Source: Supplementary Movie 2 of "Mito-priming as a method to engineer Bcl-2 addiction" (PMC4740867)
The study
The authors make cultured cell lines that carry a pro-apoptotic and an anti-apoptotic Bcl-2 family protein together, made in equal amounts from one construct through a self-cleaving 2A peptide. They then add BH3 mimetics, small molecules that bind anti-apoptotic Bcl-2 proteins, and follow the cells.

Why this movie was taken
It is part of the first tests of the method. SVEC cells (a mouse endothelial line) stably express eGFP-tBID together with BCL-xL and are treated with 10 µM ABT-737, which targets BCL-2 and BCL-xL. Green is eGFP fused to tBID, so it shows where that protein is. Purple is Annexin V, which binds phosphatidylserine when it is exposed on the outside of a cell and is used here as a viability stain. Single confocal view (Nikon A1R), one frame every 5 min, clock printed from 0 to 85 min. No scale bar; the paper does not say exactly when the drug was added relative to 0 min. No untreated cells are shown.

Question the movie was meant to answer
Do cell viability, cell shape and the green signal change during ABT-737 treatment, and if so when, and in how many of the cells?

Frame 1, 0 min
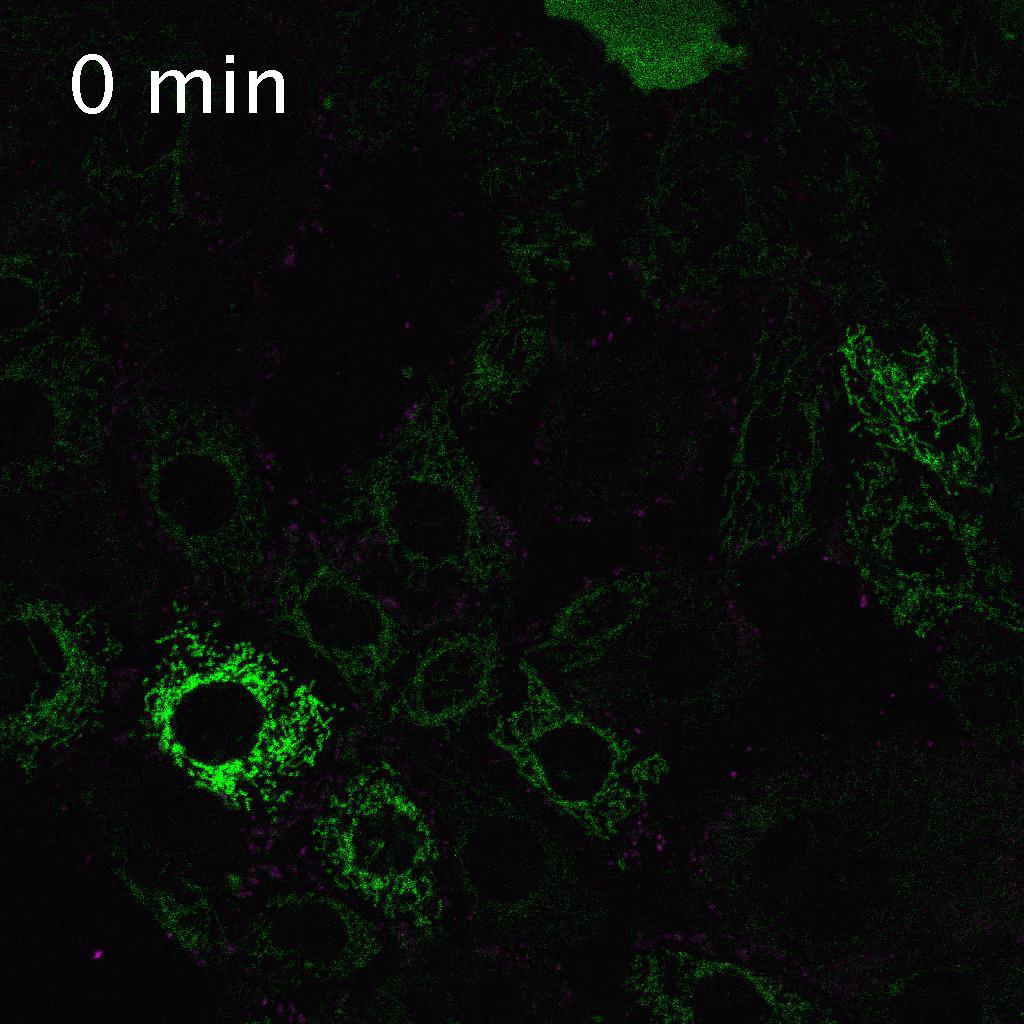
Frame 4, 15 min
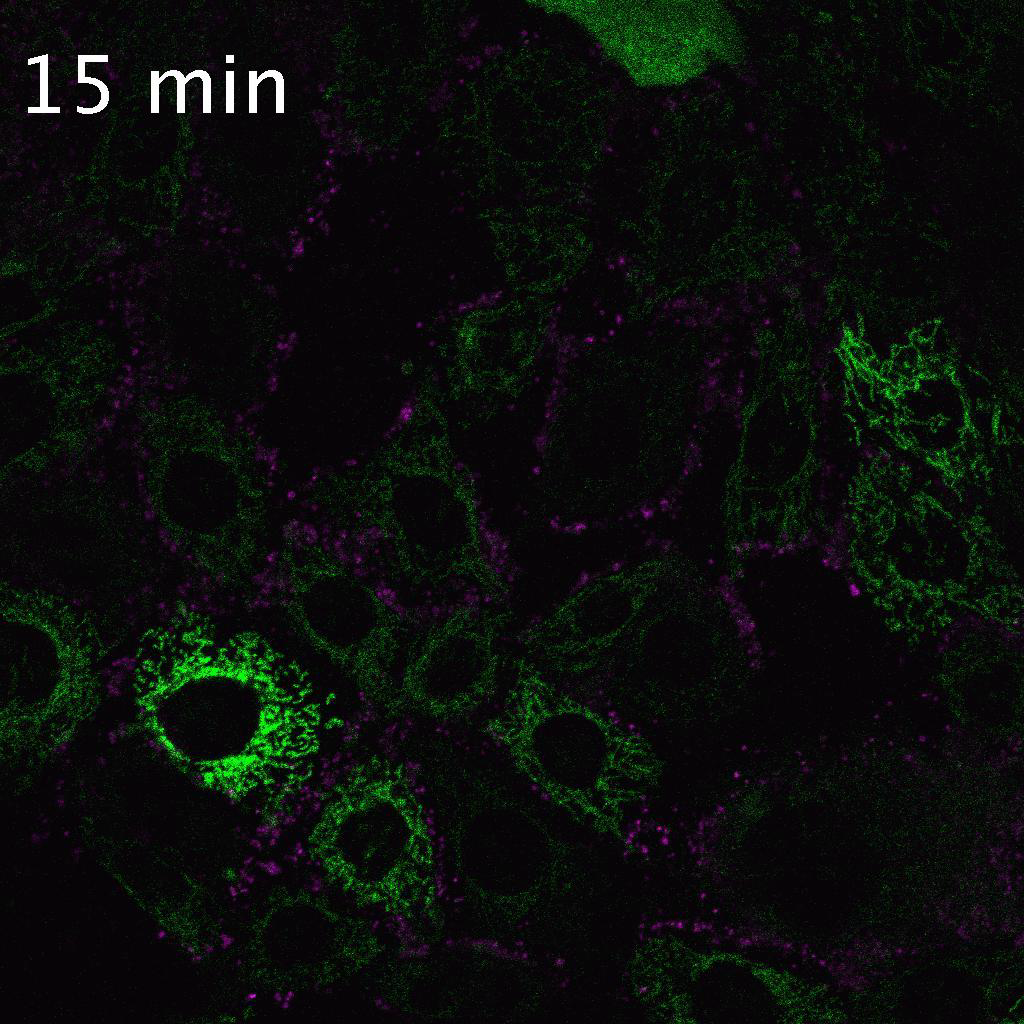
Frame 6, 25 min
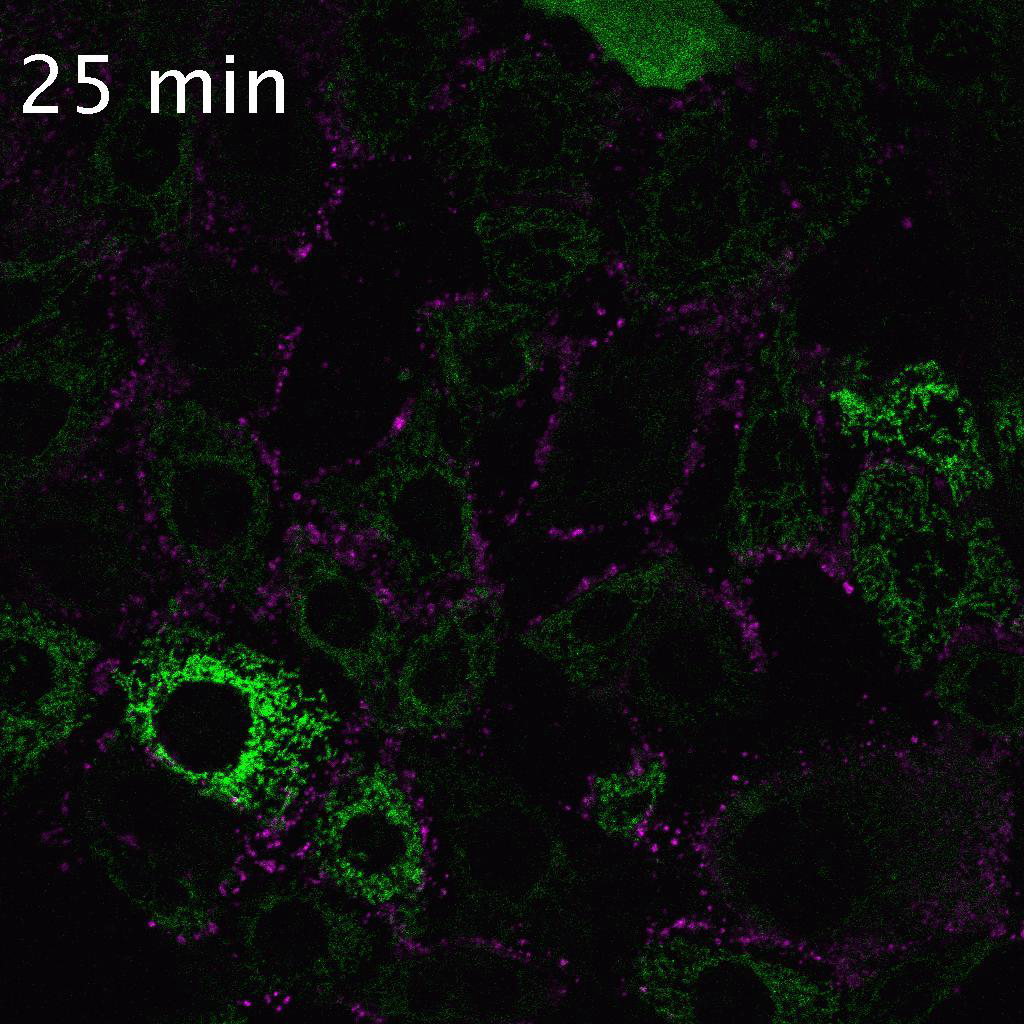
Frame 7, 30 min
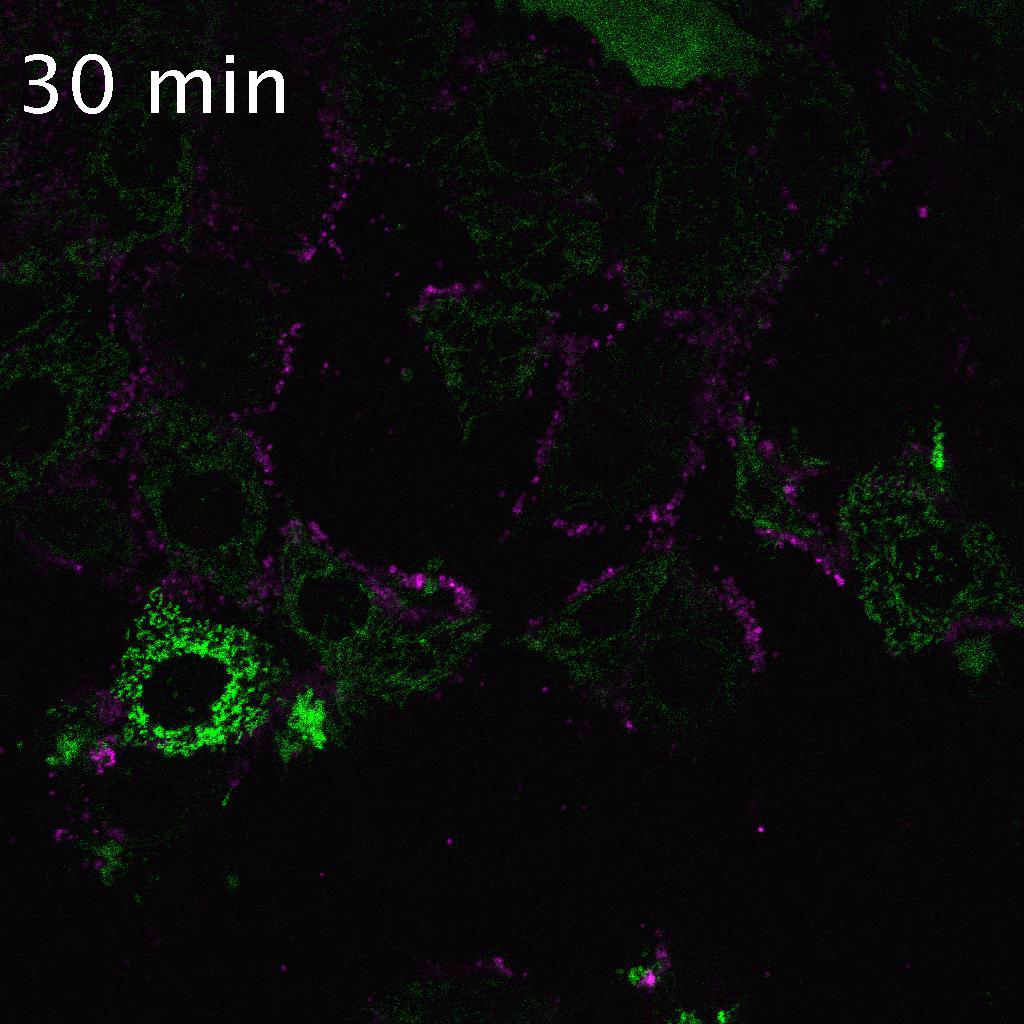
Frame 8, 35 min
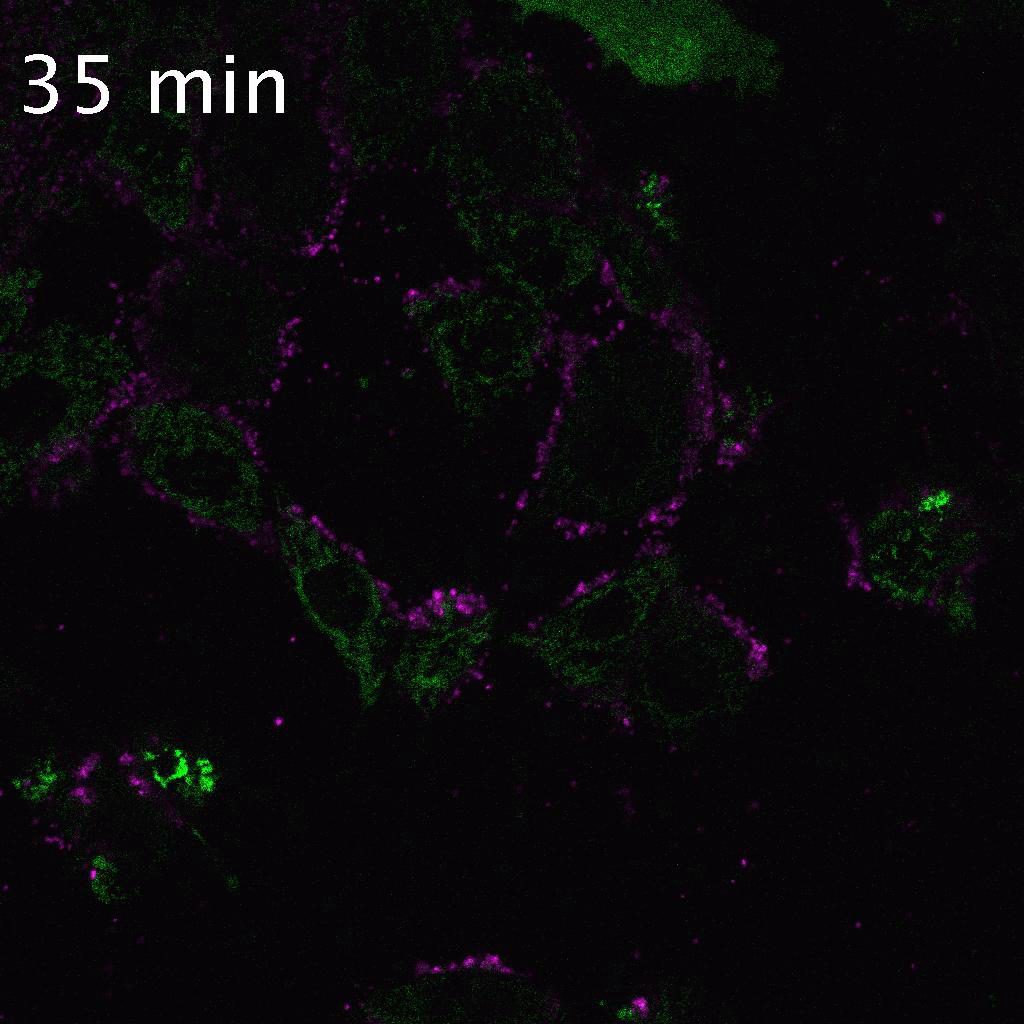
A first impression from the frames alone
Cells with diffuse eGFP outlast the monolayer and spread into vacated ground. Seen: cells with diffuse rather than thread-like eGFP stay attached to 85 min. A second one enters or spreads at the corner from about 50 min and enlarges while nearly all cells with mitochondrial eGFP have collapsed. Inference: they may lack functional mitochondrial tBID, carry a rearranged or cleaved construct, or have defective BAX/BAK. Alternatively they have died of nothing only because the movie is short. If they are escapees, the 2A line contains a pre-existing resistant subclone that would take over under selection. Few cells are seen and all lie at field edges.

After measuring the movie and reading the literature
Evenly green cells outlast their drug-killed neighbours
In a cell line built to die when its protector protein is blocked, 22 of 22 counted cells with green mitochondria had collapsed by 85 min, whereas one cell that was evenly green from the start stayed attached and a second one moved in, but with so few cells it is not known whether these cells resist the drug or why.

What could not be tested comes first: no sequence, sorted blot, mitochondrial marker, untreated control or long follow-up exists for these cells, and the only repeat, one diffuse cell in Movie 3, came out against healthy survival. It blebs from 0 min and rounds by 30 min, although it stays attached to 65 min.

The contrast in Movie 2 is nevertheless real. I listed 22 cells with dark nuclei at 0 min; 22 of 22 had collapsed or left by 85 min and all but one by 65 min. Cell A, evenly green from frame 1, is the only diffuse cell followed throughout, and it is attached at 85 min. Cell B enters at 40 min and reaches about 10,800 px by 80 min with changing protrusions. Because a cell that walks in late must be a survivor, B adds little to the comparison. Texture separates the two diffuse cells (0.11-0.14 in intact areas) from thread-like ones (0.40-0.62), and neither has an Annexin V rim in frames 10-18.

A is not simply healthy. Its body breaks into bleb-like lobes at 45-60 min, its sheet frays at the end, and its area finishes about where it began. It might be two overlapping cells. Spreading into vacated ground cannot be told from ordinary crawling at the frame edge. A general dimming between frames 6 and 7 also affects area.

The cause is inferred. Soluble GFP without membrane-held tBID fits the first-frame appearance and, in the one Movie 3 cell, equal green in nucleus and cytoplasm. A retroviral, drug-selected line sorted only for GFP could carry such cells. Against it, the uncropped S1a and S1c GFP blots show no strong fragment specific to this line; the strong lower band in the Fig 2b scan is more likely leftover BCL-xL signal. A rare class could escape a bulk blot. Slow dying is the main rival, and one dim cell among the 22 lasted to 80 min.

Survivors as such are not new. The paper plots incomplete killing, Movie 1 has spread SYTOX-negative cells at 9 h whose eGFP is unknown, and fractional killing is known, there as a non-genetic effect. What is left is the idea that the GFP pattern before treatment marks survivors. On one cell of each kind followed from the start in two movies, one of them blebbing, I put this at about 27%. Sorting, sequencing and re-treating diffuse cells would decide it.

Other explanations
(a) Slow responders that would die later: about 35%. For: blebbing in A and Movie 3; the paper's SYTOX uptake takes 3-13 h; no. 6 of the 22, a dim cell with a dark nucleus, lasted to 80 min. Against: no Annexin rim; active protrusion.
(b) Full-length tBID held in cytosol with BCL-xL: about 6%. Against: PMC9613888 (opened) finds BH3-only partners hold BCL-xL on mitochondria.
(c) BAX/BAK-defective cells: about 3%; would not make eGFP-tBID diffuse.
(d) Diffuse look as a late stage of dying: about 3%; present at 0 min, and the 22 collapsing cells stay granular.
(e) Optical artefact for the diffuse look: about 3%; focus or gain shift does affect area and brightness.
Separate from these: spreading into vacated ground as a response is untested, because ordinary crawling across the frame edge looks the same; A returns almost to its starting area. Cell A may be two overlapping cells, a bright one that died at 45 min and a thin living one; not excluded. A subclone that takes over is untested.

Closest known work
Nearest: PMC4461398 (opened), fractional killing by TRAIL: a minority survives, survivors are not a stable genetic class, and replated cells show the same fractional death. Same: survivors in a sensitive line. Differs: other trigger, no visible marker. Left as new: only the suggestion that the GFP pattern before treatment marks survivors, resting on one cell followed throughout.
PMC4740867 (source, opened): residual survival plotted, diffuse cells not described.
PMC9613888 (opened): cell-to-cell variation in priming, not clonal; label on BCL-xL.
PMC3185545 (opened): retroviral error rates of 2e-5 to 6e-6 per nucleotide per cycle, and citations to rearrangement in MLV vectors; not this construct.
PMC5864878 (opened): tBID/BAX/BCL-xL thresholds by modelling.
PMC7810754 (abstract only): lamellipodia of neighbours in apoptotic extrusion.

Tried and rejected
Rejected: saturation (grey means 59-90 in Movie 2; at most 0.5% near-saturated pixels in the Movie 3 cell); whole-field gain as the cause of B's brightening; diffuse GFP as a dying stage; the Fig 2b extra band as proof of a GFP fragment (not repeated in S1a or S1c). Dropped: automatic SYTOX count in Movie 1, since detections fell as green rose; my by-eye range of 35-45 spread cells at 9 h is rough. The automatic occupancy in a check is confused by debris and by cells moving through the circles (for example nos. 5 and 15), so the 22 of 22 rests on reading its pictures. Searches on loss of a fused toxic gene and escape from engineered BCL-2 dependence gave nothing specific.

